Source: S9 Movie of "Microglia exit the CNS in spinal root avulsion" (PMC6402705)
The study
The authors use a laser to injure the sensory root of the spinal cord in living, anaesthetised zebrafish larvae, as a model of obstetrical brachial plexus injury, and film how phagocytic cells (microglia and macrophages) behave.

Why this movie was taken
It is one of a set of excerpts used to examine encounters between phagocytic cells of the same or different type. It comes from a 24-hour spinning disk confocal time-lapse begun at 4 days post fertilization in Tg(pu1:gfp);Tg(sox10:mrfp) larvae. Green (pu1) labels both microglia and macrophages; red (sox10) labels glia and neurons of sensory and spinal nerves. Top: merged colours; bottom: greyscale, apparently the green channel alone. The dark blue triangle marks macrophage 1 and the light blue triangle macrophage 2; the yellow box marks the region of interest for the pair. The printed clock runs from 00:00 to 05:15, apparently hours:minutes, about 5 min per frame. No scale is given. The caption does not say whether this fish was injured, though the text implies it.

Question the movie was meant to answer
How do the two marked cells move and behave in relation to each other over time?

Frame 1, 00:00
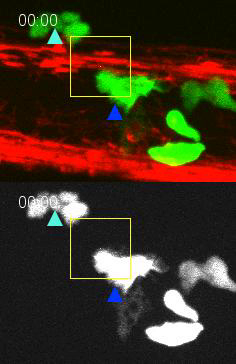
Macrophages and microglia, the phagocytes of the zebrafish larva, share the pu1 reporter, so GFP marks the lineage but cannot tell the two apart; the authors identify the marked pair as macrophages. These cells crawl on actin-driven protrusions, sample their surroundings, and engulf debris and dying cells. After nerve injury, damage signals generally draw them in, so neighbours are likely to meet. The movie asks what such a meeting does: whether the cells ignore, repel, follow or adhere to each other.

At the start the two macrophages are apart, on opposite sides of a sox10-labelled tract of glia and neurons. Macrophage 1 lies along one flank of the tract, spread and angular, with blunt lobes and a tapering extension that suggest an actively protruding cell. Macrophage 2, beyond the other flank, shows as clustered rounded lobes, perhaps one folded cell or several touching ones. The region of interest between them is partly filled by macrophage 1, while macrophage 2 only reaches its corner, and no contact is visible. Other pu1-positive cells nearby include two bright, smooth-edged ones near the second sox10 tract. A faint pu1-positive meshwork below macrophage 1 surrounds sox10 signal, possibly a phagocyte handling debris. No break in either tract is obvious, so this frame alone does not establish injury.

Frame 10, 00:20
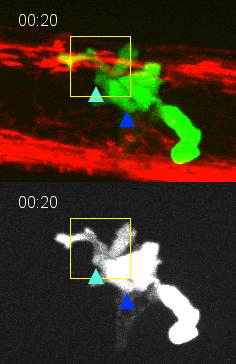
Macrophage 2 migrates to macrophage 1 and meets it within 20 minutes, while macrophage 1 stays largely in place, so the approach is one-sided. Macrophage 2 stretches across the sox10 tract by 00:05, passing over, under or between its fibres. Its lobes move together, favouring one folded cell. By 00:10 it has spread on the near side, and one of several protrusions reaches macrophage 1. That touch lasts through 00:15 and brings no visible recoil; by 00:20 the two bodies overlap, and a thin arm, probably macrophage 2's, reaches back to the tract.

Fast elongation followed by branching suggests actin-driven crawling and probing, with the body probably pulled forward by actomyosin. A chemical cue from macrophage 1 or from shared debris could guide it; the frames cannot separate these. Overlap in projection also cannot prove membrane adhesion.

The dimmer neighbour narrows toward macrophage 1 and is no longer distinct by 00:15. The two smooth cells come together into one elongated profile abutting macrophage 1, so the encounter may involve more than the marked pair.

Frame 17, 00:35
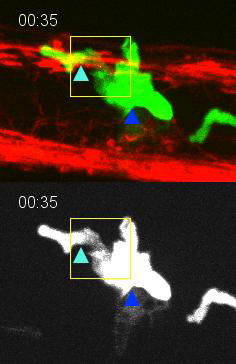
Macrophage 2 keeps probing while it stays joined to macrophage 1: it pulls in, then reaches back out along the sox10 tract. Its arm to the tract is gone by 00:25, when the marker places macrophage 2 within the shared mass. By 00:30 an arm lies along the tract again, extending farther than before, and it persists at 00:35 with a dim bridge still leading to macrophage 1. Withdrawal and regrowth within about 5 minutes each fit rapid actin remodelling, with actomyosin probably driving the retraction. Contact that outlasts such a cycle hints at adhesion, though overlap in projection could mimic it.

Macrophage 1's body again stays put, while lobes of the joint mass cross the tract, withdraw by 00:30 and return by 00:35; their owner is unclear. The elongated neighbour merges with the mass in outline, and its far end frays into small protrusions at 00:30. By 00:35 the mass ends in a blunt lobe, with a separate pu1-positive cell farther along, either part of that neighbour's group leaving or a new arrival.

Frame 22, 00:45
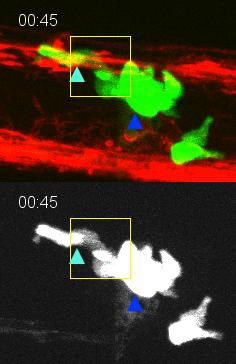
Macrophage 2 stays extended along the sox10 tract and tethered to macrophage 1, rather than breaking away or rejoining the mass. Its arm thins to a slender process at 00:40 and is thick again at 00:45, while its tip stays in nearly the same place and a dim bridge persists. Cytoplasm probably drained towards the mass and then flowed back, squeezed by actomyosin; a change in depth could look similar. The bridge is dim presumably because it holds little GFP-filled cytoplasm, and which cell owns it is unclear. Its survival through this change strengthens the case for adhesion without proving it.

Macrophage 1's mass becomes more compact: the lobe across the tract shortens stepwise, and the blunt lobe on the opposite side is pulled in by 00:40. By 00:45 several short lobes have formed facing the tract, so protrusion is being redirected rather than stopped.

The separate pu1-positive cell changes from a bent strand to a rounded body with two protrusions beside the second sox10 tract, without joining the pair.

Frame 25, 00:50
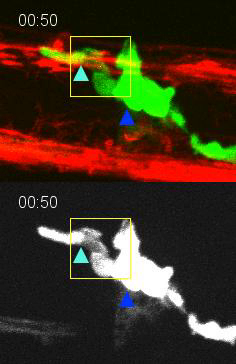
Macrophage 1 now concentrates its protrusion instead of probing at several points. One of the short lobes facing the sox10 tract has grown into a broad, tapering arm across it, while the neighbouring lobes have been pulled in or shrunk to a knob. Such a switch within 5 minutes fits competition between protrusions for actin and membrane, with the winning arm filled by cytoplasm squeezed from the rest of the body. As the mass is shared, macrophage 1's ownership of the arm is only probable.

Macrophage 2 holds its position, its arm slightly thinner and the dim, curved bridge intact, so contact survives another reshaping of its partner.

The separate pu1-positive cell stretches along the second sox10 tract, and a beaded strand from the mass nearly meets its near end. The strand may have grown from the faint process present there at 00:45, or be a trailing tether; a faint thread spans part of the gap, but contact is unproven. That cell may therefore be less independent of the pair than it looked.

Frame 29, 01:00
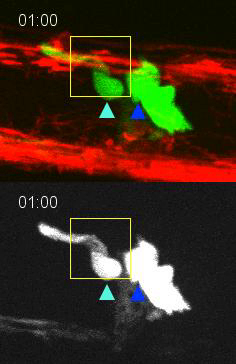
Macrophages 1 and 2 now come apart, by a small withdrawal rather than a rapid flight. By 00:55 macrophage 2 has shortened its arm on the sox10 tract and gathered its cytoplasm into a rounded body that barely touches macrophage 1, and by 01:00 a narrow gap separates them. Its arm then reaches back to nearly the same place, suggesting that it reuses a path along the tract, although a brief focus change could exaggerate the cycle. The dim bridge is now best read as part of macrophage 2, linking arm and body, so its earlier persistence was weaker evidence for adhesion than I suggested.

Macrophage 1 withdraws its arm across the tract and by 00:55 opens a dim-centred, bright-rimmed lobe on its far side, perhaps a ruffle, cup or large vacuole. By 01:00 that lobe is gone, a shorter lobe reaches the tract again and a pointed end extends towards the second tract. Protrusion away from the contact fits mild repulsion, but ordinary probing could produce it too.

The beaded strand is lost, and the third cell leaves the field.

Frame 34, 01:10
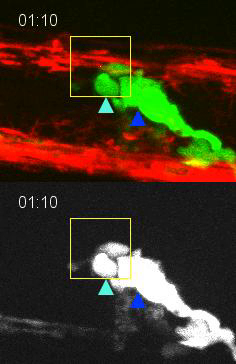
Macrophages 1 and 2 meet again, so the separation lasted only about 5 minutes and now looks like a pause in probing, which weakens the case for repulsion. By 01:05 macrophage 2 has withdrawn its long arm from the sox10 tract, its body joins macrophage 1 broadly, and a thin process points along the tract towards its partner. This suggests a reversal of polarity, with actin assembly shifting to the side facing macrophage 1. By 01:10 macrophage 2 is rounded and a dimmer lobe, probably its own, arches over the contact. A narrow dark seam between the bodies argues against fusion.

Macrophage 1 meanwhile turns its pointed end into a long arm, its body narrowing as cytoplasm probably flows into it. The arm meets or overlaps a pu1-positive cell beside the second tract, perhaps the third cell returning. Macrophage 1 can therefore apparently engage two neighbours at once, although projection cannot prove either contact.

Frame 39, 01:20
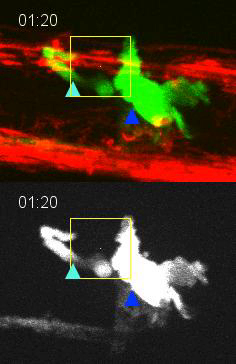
Macrophage 2 reverses again and pulls away from macrophage 1, so its last return was another brief visit. By 01:15 it has sent a long, thin arm back along the sox10 tract while its rounded body still touches its partner. By 01:20 the arm is shorter, thicker and hooked, and the body has shrunk beside a narrow gap. Cytoplasm probably flows from body to arm through the dim link, moving the cell without dragging it whole. Repeated touch and release argues against stable adhesion, but repulsion remains unproven.

Macrophage 1 also repolarizes: its long arm is bent by 01:15 and reduced to a slender process by 01:20, as a lobe grows across the sox10 tract and a broad, dim, ruffled sheet spreads on the opposite side. Its neighbour beside the second tract is gone by 01:15, so that apparent contact was brief. Sox10-positive particles newly appear at 01:15 between macrophage 1 and the second tract, among dim pu1 signal, and by 01:20 a compact sox10-positive spot overlaps macrophage 1's edge. This is possibly debris being handled, but engulfment is not shown.

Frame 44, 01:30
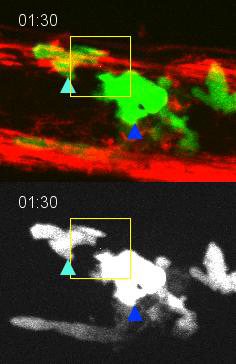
Macrophage 2 completes its departure by shifting its cytoplasm onto the sox10 tract instead of snapping away. By 01:25 its hook has straightened into an arm reaching farther along the tract, while its rounded body has dwindled to a dim link. By 01:30 the link is gone and the cell is compact and branched, with a clear gap to its partner. Actomyosin probably emptied and retracted the rear. One branch already points back along the tract, so this is not simple flight.

Macrophage 1 sends a process towards its departing partner at 01:25, then draws in its arm across the tract and rounds up. A notch beside a new lobe apparently narrows to a small dark hole, perhaps as lobes fold together; a vacuole is possible.

The dim sheet narrows at its neck, and by 01:30 a separate pu1-positive cell lies beyond, so what I called macrophage 1's sheet may have been an overlapping neighbour. The sox10-positive spot slides off macrophage 1's edge and by 01:30 lies in a much dimmer pu1-positive patch, so macrophage 1 overlapped it rather than keeping it; a dim phagocyte may be carrying it. Another elongated pu1-positive cell on the second tract now shows its blunt end.

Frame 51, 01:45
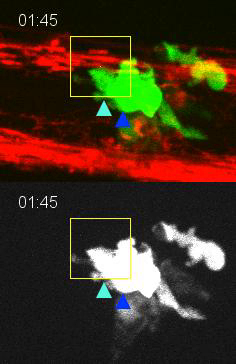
Macrophage 2 returns to macrophage 1, this time moving its whole body off the sox10 tract, so its departure was another excursion. At 01:35 it lies farther along the tract while macrophage 1 points a process across the gap. By 01:40 macrophage 2 stretches back, a dim link joining its arm to a bright knob against macrophage 1. A partial dark seam suggests that the knob is macrophage 2's new front, though macrophage 1's process could contribute. By 01:45 the arm has emptied to a faint thread with a tiny knob, probably a retraction fibre, and the bodies overlap. Mutual attraction is possible, but macrophage 2 does most of the travelling.

Macrophage 1 sends a pointed lobe across the tract, then shortens it. Its dark hole opens to the outside at 01:35, favouring a fold between lobes over a vacuole.

The elongated cell on the second tract shortens towards the dim meshwork beside macrophage 1 and is gone by 01:40, so it may have been an arm of a cell there.

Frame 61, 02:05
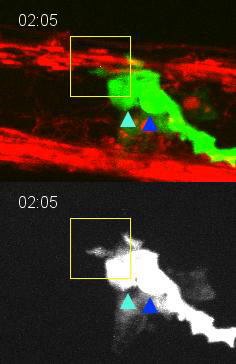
Macrophage 1 now leaves its post and macrophage 2 moves with it, so the pair travels in contact for the first time. At 01:50 macrophage 2 reaches back to the sox10 tract, but that arm dims and shortens from 01:55 as its cytoplasm gathers beside macrophage 1.

Macrophage 1 first puts out only small lobes and frayed processes. By 02:00 it has sent a thick arm towards the second tract, and by 02:05 the arm overlaps that tract and leaves the field as the body narrows. Actin assembly at the tip, with cytoplasm squeezed forward by actomyosin, probably drives this. A dimmer process lay along much the same route earlier, but its owner is unclear.

Both bodies shift by a similar distance, and a notch and small dark gap between them argue against fusion. Macrophage 2 may be following, be pulled by adhesion, or share a cue.

The pu1-positive cell on the first tract moves away beyond it and fades, perhaps leaving focus.

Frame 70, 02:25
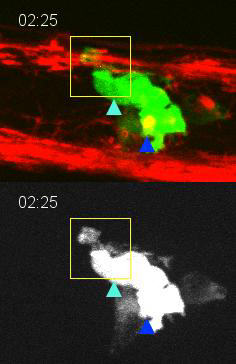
Macrophage 1 gives up its long reach but not all the ground: the arm crossing to the second sox10 tract holds until 02:15, then retracts rapidly. By 02:20 its far end is a lobed blob on the tract, joined to the body only by a narrow neck; by 02:25 the mass is compact with one short foot towards the tract. Actomyosin probably pulled the arm in, its cytoplasm refilling broad lobes.

Macrophage 2 instead polarizes towards the first tract, its pointed process broadening into a blunt lobe by 02:25. The bodies stay joined but the marked cells draw apart, so their shared travel was brief, and obligate following looks less likely.

Macrophage 1's new lobe covers a sox10-positive spot already there, so overlap is as likely as engulfment. More suggestively, a dim pu1-positive neighbour and its sox10-positive body shift together, as expected of a phagocyte carrying cargo. Another dim pu1-positive patch appears on the first tract, owner unclear.

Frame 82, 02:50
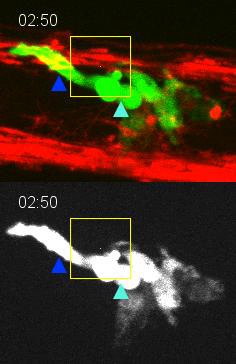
Macrophage 1 crosses over its partner and, by the markers, the two swap sides, making macrophage 1 the traveller for once. It draws in its foot towards the second sox10 tract by 02:35 and throws a broad wedge over the first tract by 02:40. At 02:45 it arches across macrophage 2, with a small knob on a thin stalk beyond. By 02:50 the knob has become a long, thick arm along the tract, probably filled by cytoplasm that actomyosin squeezed through the dim neck.

Macrophage 2 had already pointed that way, so the knob could instead be its own front. The arm, however, is brighter in the pu1 reporter than macrophage 2 was on this stretch at 01:30, and matches macrophage 1, which favours the markers. If they are right, contact neither blocks nor repels macrophage 1, and the tract may serve both cells as a track.

Macrophage 1 leaves the sox10-positive spot behind, so it was overlapped rather than engulfed. A dimmer, frayed pu1-positive strand remains at its old site, either its trailing rear or an uncovered neighbour. The dim patch on the first tract joined macrophage 2's tip, so was probably its process.

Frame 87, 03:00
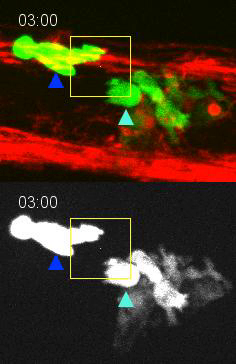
Macrophages 1 and 2 part completely, so the crossing ended in separation, not fusion or lasting adhesion. By 02:55 macrophage 1 has brought its bulk onto the first sox10 tract, its front swelling into a rounded end that advances no further while its rear thins to a tapered tail. Actomyosin probably squeezed cytoplasm out of the rear and then pulled it in, leaving a blunt lobe by 03:00. A second lobe points back along the tract and persists, so the cell is already probing in reverse and not simply fleeing. Once apart, the cell on the tract is clearly the larger and brighter in pu1, as macrophage 1 was before the crossing, so the swap of sides is probably real.

Macrophage 2 stays behind and sends a hooked process almost to the departing tail, perhaps reaching after it or stretched as contact broke. By 03:00 that process is withdrawn into a rounded body with a short ruffled edge facing the gap.

The frayed strand stays beside macrophage 2, briefly reaching towards the tract at 02:55. It is dimmer than either macrophage and holds sox10-positive specks, so it is unlikely to be macrophage 1's rear and is probably a neighbour.

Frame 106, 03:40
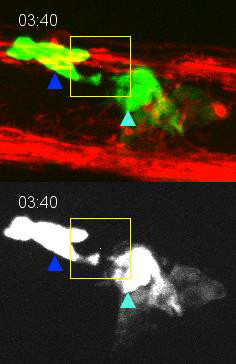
Macrophages 1 and 2 court each other across the gap without making clear contact, and the initiative passes from 2 to 1. Macrophage 1 stays parked on the first sox10 tract while macrophage 2 sends out a thick, veil-tipped process by 03:05, draws it in by 03:20, opens a ruffled front and reaches out again at 03:30. Repeated extension towards the same partner suggests attraction, probably with actin assembly recurring on that side.

By 03:40 macrophage 2 has rounded up, and macrophage 1, its tract lobe shortened, carries a thin process ending in a knob. The knob lies near macrophage 2's former tip, so it could be a remnant of that cell, but its dim neck joins macrophage 1.

The frayed strand touches or overlaps macrophage 2, stretches to the second tract by 03:10 and then shortens. It stays dimmer than macrophage 2 throughout, so it is more likely a neighbouring phagocyte than that cell's rear. It develops a dim-centred, bright-rimmed ring, with the brightest sox10 specks at the ring's edge rather than clearly inside, so a vacuole is as likely as a loaded phagosome. The much dimmer pu1-positive cell beyond gives a better sign of uptake: around 03:05–03:25 its compact sox10-positive body often sits in a pocket of weaker pu1 signal. A body lying at another depth could look similar.

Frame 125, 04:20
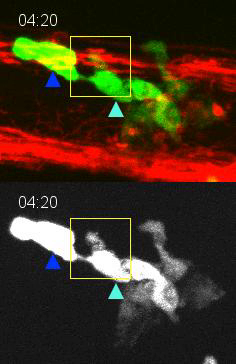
Macrophages 1 and 2 turn from reaching across the gap to apparent contact, each advancing and withdrawing in turn. Their tips almost or just touch at 03:45. Macrophage 1 then draws in its knob while macrophage 2 pushes a thick lobe forward, so the touch does not repel both. Macrophage 2 rounds up by 04:05 as macrophage 1 regrows the knob on a neck along the same route. This regrowth supports the knob as macrophage 1's own probe rather than a remnant of macrophage 2.

By 04:10 macrophage 1 has instead bent its tract lobe towards its partner, and by 04:20 its lobes are drawn in while macrophage 2 stretches forward. A thin bridge joins the tapered points, owner unclear. Recurrent actin assembly on facing sides, probably guided by a local cue, would explain this.

The body behind macrophage 2 keeps a dim centre at nearly the same place through most of the interval, so this is a lasting compartment such as a vacuole, phagosome or nucleus rather than a passing cup; a second dim centre comes and goes nearer macrophage 2. Sox10 signal does not fill the lasting one. At 04:10 the body looks nearly separate from macrophage 2, supporting the view that it is a neighbour. Another dim pu1-positive cell extends an arm across the first tract.

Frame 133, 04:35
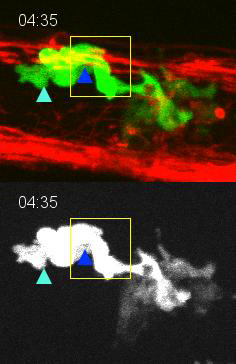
Macrophages 1 and 2 turn their tip contact into a broad overlap and, by the markers, swap sides a second time, so contact again does not stop either cell. By 04:25 macrophage 2 has opened several lobes, one along the first sox10 tract with a dimmer sheet beneath, while macrophage 1's facing edge becomes ragged. By 04:30 the bodies overlap around a dim pocket, probably a fold between lobes. Macrophage 1's far end then retracts, and by 04:35 an arched arm reaches away behind its marker as a dim, frayed lobe marked macrophage 2 emerges on the opposite side. Actin-driven fronts and actomyosin contraction at the rear could carry the cells past each other. The emerging lobe is as dim in pu1 as macrophage 2 can be, and the arch is brighter, which fits the markers, although a thin front would also look dim.

A clear gap at 04:30 confirms that the body behind macrophage 2 is a separate neighbour. By 04:35 a thin process links that neighbour to the arched arm, owner unclear, so a third cell may be joining the encounter.

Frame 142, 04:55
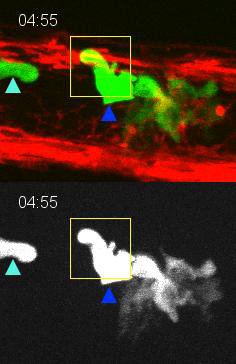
Macrophages 1 and 2 separate completely and polarize in opposite directions, so this broad overlap also ends without fusion. By 04:40 macrophage 2 has stretched along the first sox10 tract and partly out of the field, still joined to its partner. By 04:45 a clear gap separates two smooth, rounded ends. Macrophage 2's rear then creeps away, its front out of view.

Macrophage 1 holds its end of the gap until 04:50, then quickly draws it in to a small bulb, as its bulk becomes a broad wedge beside the neighbouring cell. Actomyosin probably squeezed cytoplasm out of the rear into that front. Each cell leaves on a side occupied before the overlap, so a rebound with swapped markers is possible. The cell beside the neighbour, however, has the strong pu1 signal and nearly the area that macrophage 1 had on the tract, while the departing cell is dimmer like macrophage 2, so passing is the better reading.

The neighbour's link to macrophage 1 thins, then widens by 04:55 to broad contact with a partial seam. Its upper bright-rimmed ring, with sox10-positive signal beside it at 04:40, shifts and is gone by 04:55, suggesting a transient cup or fold, whereas the dim centre lower in the same cell remains visible, though weaker.

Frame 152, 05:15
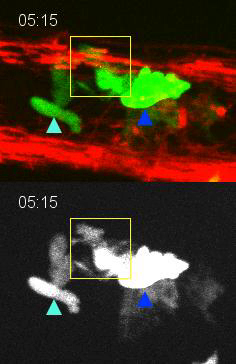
Macrophage 2 turns back, so its departure was another excursion, and it returns by a new route off the first sox10 tract. At 05:00 its rounded rear draws away as a second tip appears beside it. By 05:05 the cell is a smooth spear between the tracts, and by 05:10 its front frays. A front growing from its flank, with actomyosin emptying the old rear, would explain the turn.

Macrophage 1 does not wait: it thins its bulb, briefly forks it at 05:05, then shifts its bulk over the neighbouring cell and opens scalloped lobes on the far side. With that overlap, ownership of those lobes is uncertain.

By 05:15 macrophage 2 has shortened, and a dim lobe beside it reaches towards the first tract. Faint strands and a dim patch where the bulb lay narrow the gap, perhaps as thin sheets from both cells or another phagocyte; contact is unproven. Across the movie, the pair repeatedly meets, overlaps and parts without evident fusion or lasting attachment, which fits recurrent attraction or a shared cue.

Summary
Macrophages, here carrying the pu1 reporter, move by extending actin-driven protrusions and probably use actomyosin to pull their rear forward. In this pair, contact is repeatedly made and released. Macrophage 2 crosses the first sox10 tract and reaches macrophage 1 by 00:10. It then makes excursions along the tract, parting briefly at 01:00 and fully by 01:30, and returns by 01:45. Macrophage 1 mostly holds its site, remodelling its lobes, until both shift together briefly around 02:05. Macrophage 1 crosses over its partner at 02:45–02:50, and they separate by 03:00. They reach across the gap in turn, nearly or just touching at 03:45, overlap broadly by 04:30 and probably swap sides again. By 04:45 they have parted, and macrophage 2 turns back from 05:00. The markers at both crossings are supported by the cells themselves: macrophage 1 is the brighter in pu1 before and after each. Attraction to each other or to a shared cue could sustain these returns. Overlap in projection leaves membrane contact uncertain.

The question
The movie answers this partly. The two macrophages behave as recurrent partners: they approach, touch or overlap for minutes to over an hour, part and meet again. Macrophage 2 usually travels while macrophage 1 stays, but macrophage 1 becomes the traveller at 02:45–03:00. Approach and contact show at 00:05–00:20, separation at 01:00, 01:30, 03:00 and 04:45, and return at 01:10, 01:45 and 04:30. Lasting repulsion, stable attachment and fusion find no clear support. The study's companion movie of two microglia differs: they touch on the tract and then both turn back. What remains open is whether the cells sense each other or a shared target, and whether their membranes touch. One pair, without a matched control, cannot show an injury effect.

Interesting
1. Macrophage 2 re-extends along nearly the same stretch of sox10 tract (00:30, 01:00, 01:15), and macrophage 1 later takes it too (02:50). The tract may guide them physically or carry a cue. The reuse is fairly clear, the cause unknown; ablating that stretch, or labelling matrix and integrins, would test it.

2. Dim pu1-positive cells beside the pair seem to do the debris work. Sox10-positive particles appear at 01:15; one compact body slides off macrophage 1's edge (01:20–01:30), moves with a dim cell until about 02:35 and sits in a pocket of weaker pu1 signal around 03:05–03:25. Macrophage 1 covers another such body at 02:25–02:40 but leaves it behind. In the study's injury-response movie the dim, debris-filled cell is a microglia and the bright cells are macrophages, so these carriers may be microglia, and their debris the shared cue. I am fairly sure of the transport and less sure of engulfment or cell type. A microglia-specific reporter, acidification probes and removal of that site by laser would test this.

3. Macrophages cross each other (02:50, 04:35). Fly haemocytes repel after their lamellae collide, but not when one hits another's rear or a static cell (PMC4398973). A partner that is nearly stationary, or passing at a different depth, could therefore explain the lack of repulsion here. I am fairly confident that they pass and not confident why; mosaic two-colour labelling with membrane markers and full z-stacks would tell.

